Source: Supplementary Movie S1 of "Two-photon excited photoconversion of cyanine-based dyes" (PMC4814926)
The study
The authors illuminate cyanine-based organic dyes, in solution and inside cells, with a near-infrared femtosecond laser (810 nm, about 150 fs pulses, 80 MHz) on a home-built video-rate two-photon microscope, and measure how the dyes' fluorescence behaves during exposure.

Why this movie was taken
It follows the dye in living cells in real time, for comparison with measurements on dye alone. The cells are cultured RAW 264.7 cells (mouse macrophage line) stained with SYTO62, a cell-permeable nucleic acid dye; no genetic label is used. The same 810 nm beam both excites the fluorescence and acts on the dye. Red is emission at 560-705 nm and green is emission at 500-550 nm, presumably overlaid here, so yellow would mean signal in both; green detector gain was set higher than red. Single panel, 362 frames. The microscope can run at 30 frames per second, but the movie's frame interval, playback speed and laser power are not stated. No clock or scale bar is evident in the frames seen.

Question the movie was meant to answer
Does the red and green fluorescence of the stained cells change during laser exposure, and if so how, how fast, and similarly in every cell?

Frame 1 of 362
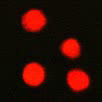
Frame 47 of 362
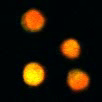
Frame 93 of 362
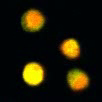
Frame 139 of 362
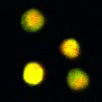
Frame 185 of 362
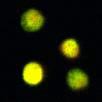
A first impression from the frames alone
SYTO62-stained cells gain a new 500–550 nm emission under the same beam that depletes their 560–705 nm emission. Seen: 500–550 nm signal starts near zero, is present by frame 11 in the lower-left cell and climbs in every cell, while long-wavelength emission later falls. Inference: a blue-shifted dye product, probably from shortening or oxidation of the polymethine bridge, rather than bleaching alone. Pulses at 810 nm may be driving this inside living cells by multiphoton absorption. Photodamage autofluorescence could add to the signal.

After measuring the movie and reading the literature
Red DNA dye turns green under infrared laser
In all four stained cells in this movie a green glow grows while the red glow fades under the infrared imaging laser, which the source paper already reports and explains as the laser changing the dye itself.

Green signal grows and red fades in 4 of 4 cells of the one movie that can show it. Green climbs from 19-27 grey levels in frame 1 to 146-236 by frame 139, then declines. It rises in 95-99% of cell pixels and in 0 of 6,216 background pixels. Blue stays flat, no frames repeat and cells hardly move.

The missing tests come first. The movie has no unstained cells, spectrum or lifetime, and I saw none for cells in the paper. So the movie shows the colour change; its cause is established by the paper's dye-only experiments, not here.

The first reader's timing needs correcting. More than half of red pixels start clipped. In pixels that never saturate, red falls almost at once in two cells, but rises 7-9% first in the other two. The product emits around 600 nm, inside the red channel. A fit adding a green-proportional part to red gives 0.53-0.61 in all four cells, but beats a constant offset clearly in only two. Against a simple one-step conversion, fitted red decay (2.5-5.7 s, assuming 30 fps) is slower than green rise (1.13-1.67 s) in all four, and green tau changes with the pixels chosen. Clipping and unknown display scaling may explain this, but I could not test it.

The explanation, a laser-made blue-shifted dye product, is the paper's own. Title, abstract and Fig 4c report it in these same cells. Dye without cells converts, with new absorption and emission bands and a new main HPLC peak among several. Rate rises with the square of power, azide slows it and D2O speeds it. Stained RAW cells lie near the dye-alone curve, except at the lowest power. Stained HeLa cells turn green only where irradiated. Autofluorescence is therefore at most a minor share, though not directly excluded. Exact product and route remain unsettled: the paper asks for more chemistry, and work on Cy7 disputes the part played by singlet oxygen.

Movie S2 is a rendering of finished letters and tests nothing here. Light-driven colour change was earlier described for DiR-labelled cells and later as photoblueing of other dyes.

The finding is confirmed, correctly explained and the main claim of its source; nothing in it is left as new. The unequal red loss between cells, already visible in Fig 4c, cannot be interpreted from this movie.

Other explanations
1. Photodamage autofluorescence. For: no unstained control seen. Against: same change in dye without cells, and green emission excited at 488 nm on a separate confocal only after conversion (this last does not by itself exclude autofluorescence). Main cause 0.03; a minor share is untested.
2. Display, gain, codec or crosstalk. For: red and green clipping, some green at frame 1. Against: 0 of 6,216 background pixels gain green, blue flat, green rises while unsaturated red falls in 2 of 4 cells. 0.01.
3. Release of quenching or energy transfer exposing existing green emission. Against: new absorption and HPLC peaks in dye alone. Main cause 0.01.
4. Drift or focus. Against: centroid shift under 2 pixels, opposite trends in the two channels. Axial focus cannot be measured. Under 0.01.
5. Different chemistry: two-carbon phototruncation by electron transfer to oxygen, as argued for Cy7. Against: azide slowed conversion and quenched green by about 63% in SYTO62. About 0.2; untested for SYTO62. This is a rival about mechanism only, within dye conversion.

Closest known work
Nearest: PMC4814926 (opened), the source paper; same cells, same result, same explanation. Nothing in the finding is left as new.
PMC3753322 (opened, passages): DiR, a lipophilic near-infrared membrane dye, permanently shifts emission after light exposure and is used to track cells in mice; differs in dye, location in the cell and single-photon conversion.
PMC11543600 (opened, passages): photoblueing of organic dyes in confocal and STED; same class of effect, treated as an artefact; my search for SYTO in it returned no passage.
PMC13022889 (opened, passages): Cy7 to Cy5 phototruncation in solution; argues for electron transfer to oxygen; different dye, no cells in the passages read.
Search results only, not opened: PMC6450962 (DiR), PMC10107923 (directed photooxidation probes), PMC10730883 (miRFP blue-shift under near-infrared light), PMC4246133 (Hoechst photoconversion).

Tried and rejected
Display change: rejected, background and blue flat. Repeated frames: none. Drift: small. Halo: red and green around cells at or below 8, no leakage seen. Delayed red loss as biology: mostly clipping in UL and LR; a real 7-9% early rise remains in MR and LL. Product bleed into red: supported over a constant offset in 2 of 4 cells, undecided in 2 of 4. One-step kinetics: not matched in this movie. Red and green zones inside cells: time for red to drop below 150 correlates with final green (0.74-0.97) and early green gain (0.58-0.79), as expected if both follow local dye amount and a fixed threshold, so not pursued.

